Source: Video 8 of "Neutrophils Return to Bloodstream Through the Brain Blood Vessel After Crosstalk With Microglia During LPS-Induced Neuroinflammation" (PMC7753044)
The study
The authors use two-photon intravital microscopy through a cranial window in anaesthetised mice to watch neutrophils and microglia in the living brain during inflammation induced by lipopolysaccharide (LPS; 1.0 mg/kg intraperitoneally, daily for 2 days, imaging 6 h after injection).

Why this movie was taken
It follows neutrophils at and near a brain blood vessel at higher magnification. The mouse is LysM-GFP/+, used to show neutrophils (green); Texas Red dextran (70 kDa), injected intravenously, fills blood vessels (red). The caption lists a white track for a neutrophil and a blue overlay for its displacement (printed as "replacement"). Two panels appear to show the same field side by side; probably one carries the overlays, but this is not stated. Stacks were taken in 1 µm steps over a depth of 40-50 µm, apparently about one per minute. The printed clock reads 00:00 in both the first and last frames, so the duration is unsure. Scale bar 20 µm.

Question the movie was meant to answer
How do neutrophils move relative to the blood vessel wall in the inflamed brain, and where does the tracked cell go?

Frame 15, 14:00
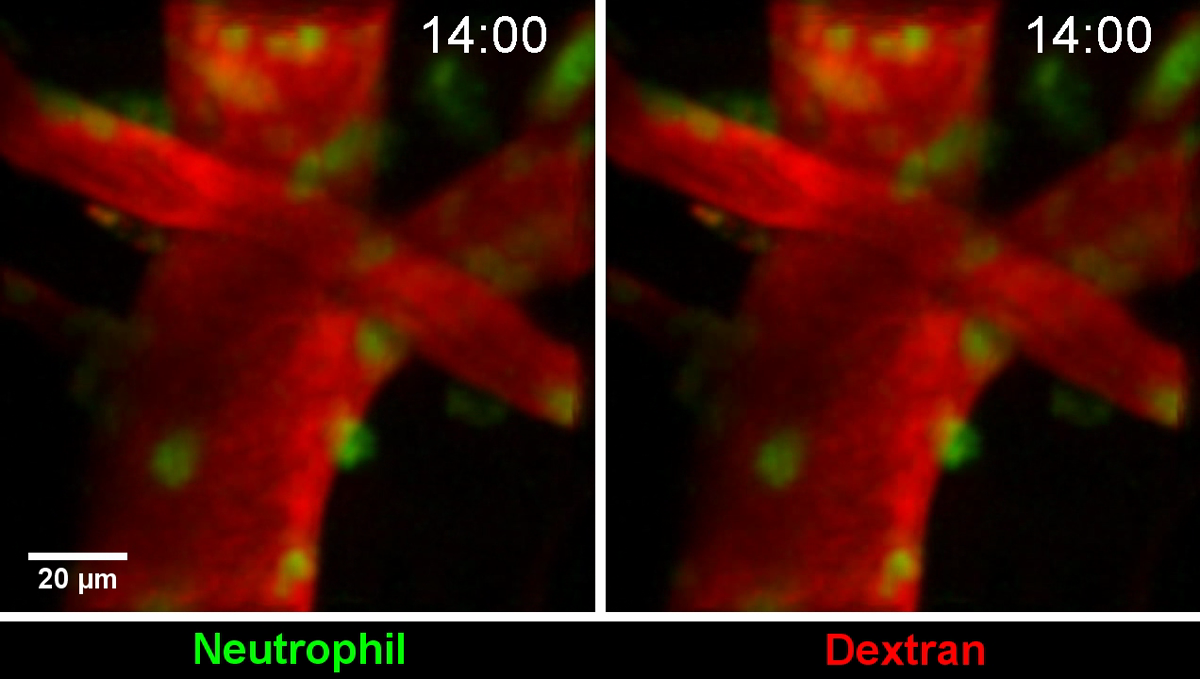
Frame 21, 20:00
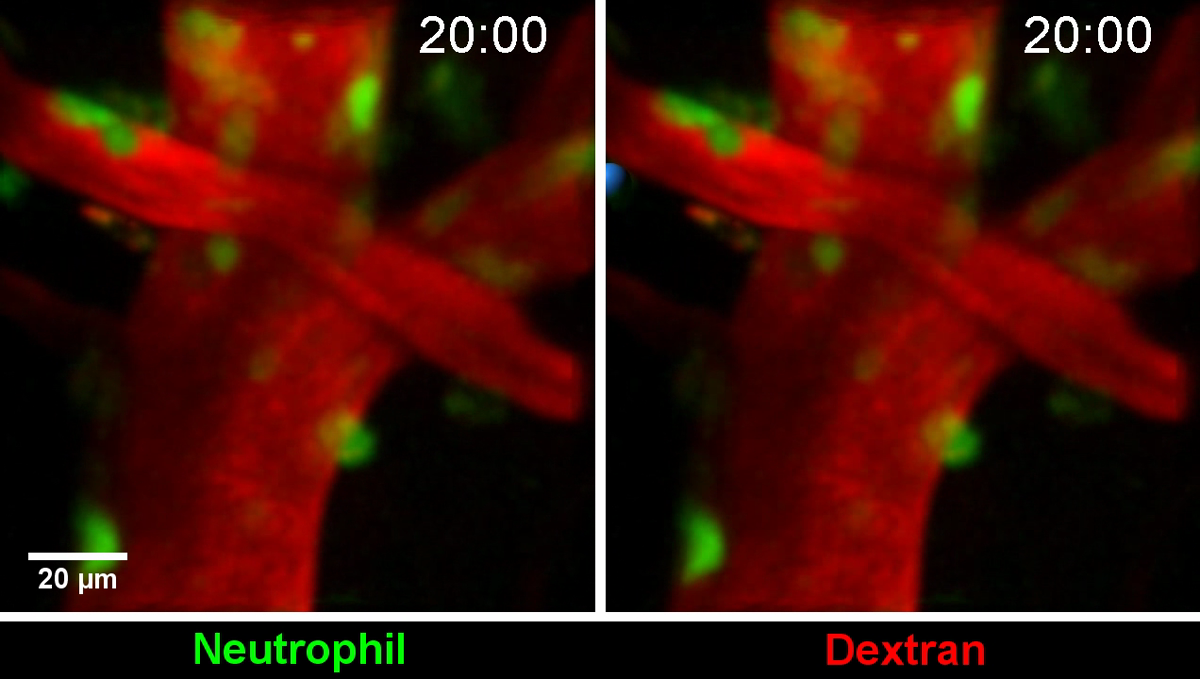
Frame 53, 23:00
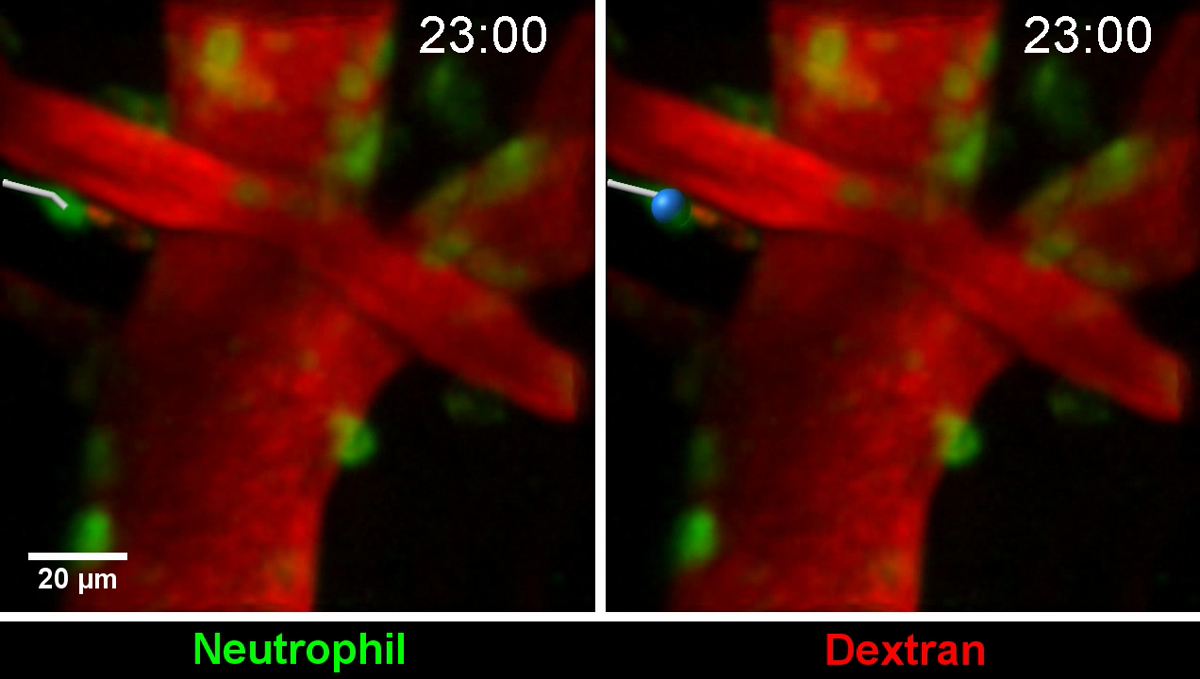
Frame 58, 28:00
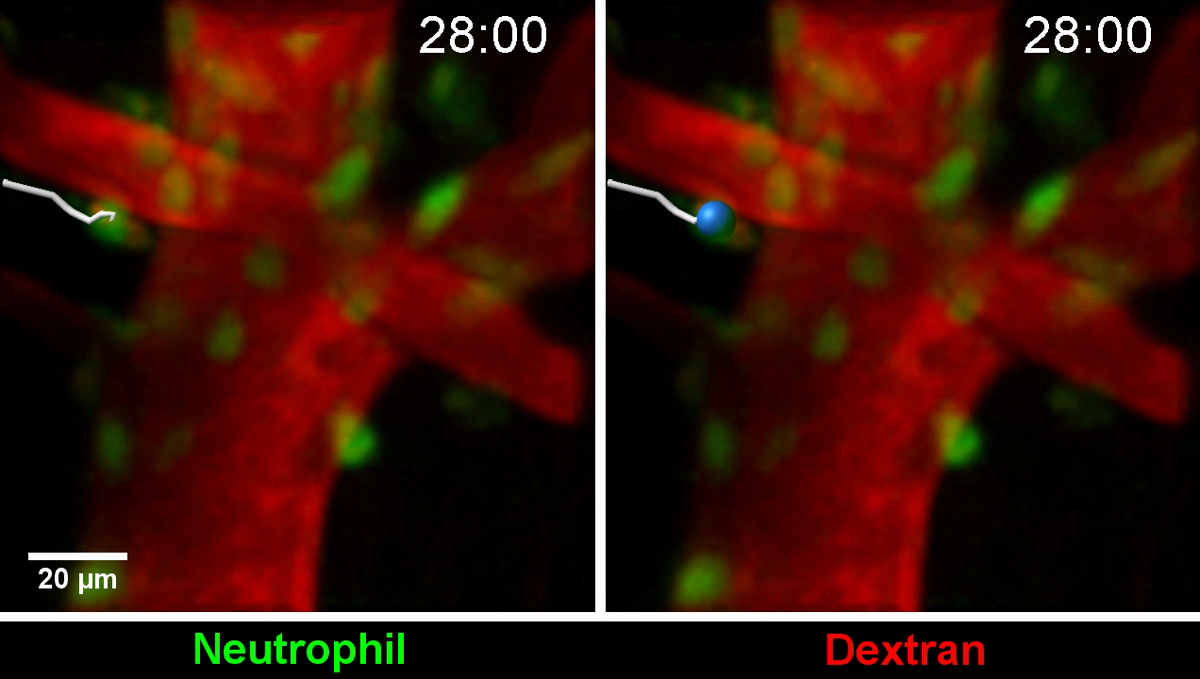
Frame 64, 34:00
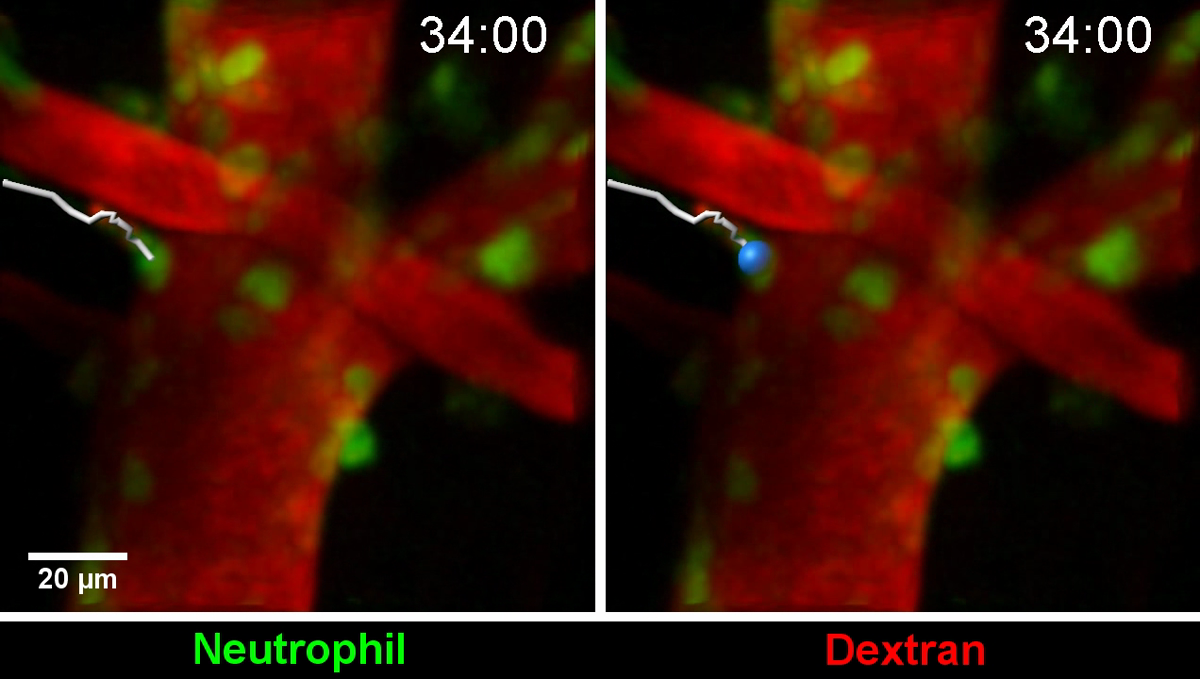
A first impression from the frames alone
Perivascular neutrophil travels to the trunk, overlaps its dextran and is lost, as expected for reverse transendothelial migration. In the frames the marked cell moves along the outside of the crossing vessel, pauses, turns to the trunk's edge and ends inside the dextran outline as its GFP fades; the marker is gone by 40:00. Re-entry into blood is documented in other inflamed venules, so it is a reasonable inference here. A pore, a squeezing shape or release into flow is not resolved, and the end point is less than one cell width inside a dim edge.

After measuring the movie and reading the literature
Claimed neutrophil re-entry into brain blood not shown
One white blood cell crawls along the outside of an inflamed brain vessel to the edge of a larger one and overlaps its outline, as the authors' claim of return to the blood requires, but these flat images cannot show whether it went in, and a second cell arriving at the same spot blurs what became of it.

The question is whether a neutrophil outside a brain vessel went back into the blood. The tests that would answer it, depth sections, labelled endothelium and faster frames, cannot be run on this file. What follows concerns one cell in one movie.

The path is real. The cell enters at the left border at 20:00, stays about 2-3 µm outside the crossing vessel's dextran edge, slows beside orange spots, rounds the corner, and at 36:00-39:00 its centre lies 4-8 µm inside the trunk's projected edge while its GFP falls from about 130 to 80. The long stop at 22:00 is an editing freeze.

The disappearance is ambiguous. The marker is removed at frame 70. Green signal is present at the end point in 8 of the next 9 frames, against 0-4 of 9 at five control discs, and then in 0 of 8. This does not prove that the cell stayed. At a stricter threshold only 3 of 9 frames count, other cells occupied the spot in 4 of 7 frames just before it arrived, and in frame 70 the bright object nearby is best read as a follower. That second cell came down the same route in frames 66-69. Either the first cell left and was replaced, or it stayed and dimmed.

Overlap does not mean entry either. Stacks span 40-50 µm, shown apparently as a projection (inference). The end point is about one cell width inside a sloping edge, which a cell climbing over or under the vessel's shoulder would also reach. The crossing vessel itself overlaps the trunk. No pore, squeezing shape or release is visible.

The companion Video 7 does not settle it. There, a dextran-filled stub joins the large vessel before the cell appears (red 30-55 against 0-1 beside it), and the track lies over that stub. Travel inside a side branch is possible, though that too is a flat view. In the main movie no such vessel is found at four points on the first stretch of the route.

The finding is the source paper's title claim. Fig. 4B shows this cell, and the text says such cells re-enter and are swept away. Elsewhere, re-entry in cremaster venules was supported by labelled endothelium and transverse sections (PMC4504024).

I score the path as confirmed, the loss as ambiguous and re-entry as undecidable: crawling on the outer wall about 45%, true re-entry about 35%, the rest passage beneath or a tracking swap. Nothing here is new. The useful part is a caution: depth evidence is missing and a second cell confounds the end point.

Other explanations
1. True reverse transendothelial migration, as the authors state: about 35%. For: inward movement in frames 66-68, falling GFP, no bright object at the end point in frame 70; rTEM is documented in cremaster venules, 26.4% of transmigration events after LPS (PMC4504024). Against: no pore, squeezing shape or release seen; maximum overlap about one cell width; identity lost as the follower arrives. Decisive tests not available.
2. Movement underneath the trunk, where signal is attenuated: about 12%. For: the fade, about 40%, coincides with overlap. Against: nothing separates it without z.
3. Tracking swap onto a luminal cell at the same edge: about 8%. For: a second blob touches the marked cell in frame 66, and cells were at this spot in 4/7 frames just before. Against: marker steps are under 5 µm/min in frames 53-69.
4. Travel inside a dim side vessel: low. Mean red before the cell arrives is 0-3 at four points along the first 66 px in x. Later points (R 18-80) cannot be tested, as spots or trunk contribute red. The same measurement does find a branch in Video 7 (R 30-55 against 0-1).

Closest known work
Nearest: PMC7753044 (opened, the source), same cell and same claim; nothing biological is left as new. PMC4504024 (opened, passages): neutrophil rTEM in mouse cremaster venules, with PECAM-1-labelled endothelium and transverse sections; same claimed behaviour, different organ, with the depth evidence missing here. PMC9686117 (opened, passages): review citing the source for reverse migration in central nervous inflammation, no new data seen. PMC6513908 (opened, passages): neutrophils in leptomeningeal, subpial and perivascular spaces after stroke; makes outside crawling plausible, different insult. PMC8284598 and PMC7190919 (search abstracts only): rTEM in other inflamed tissues. What is left is only a caution about the evidence.

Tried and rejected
Drift as the cause of overlap: rejected, at most 0.6 px. The long pause at 22:00: an editing freeze. First depth run discarded (scale bar mis-measured, white track contaminating red) and redone with pre-track red. The first 'resting cell' disc missed its cell; re-measured in a check. That right-hand cell is detected in 61/61 distinct frames, with 72-97% of its area inside the outline, but whether it is luminal is unknown, so it is weak evidence that overlap is compatible with an outside cell. My earlier statement that the green signal clearly outlasts the marker was narrowed after the threshold and control test. Bleaching as the cause of the fade: not supported, field-mean GFP does not decline.

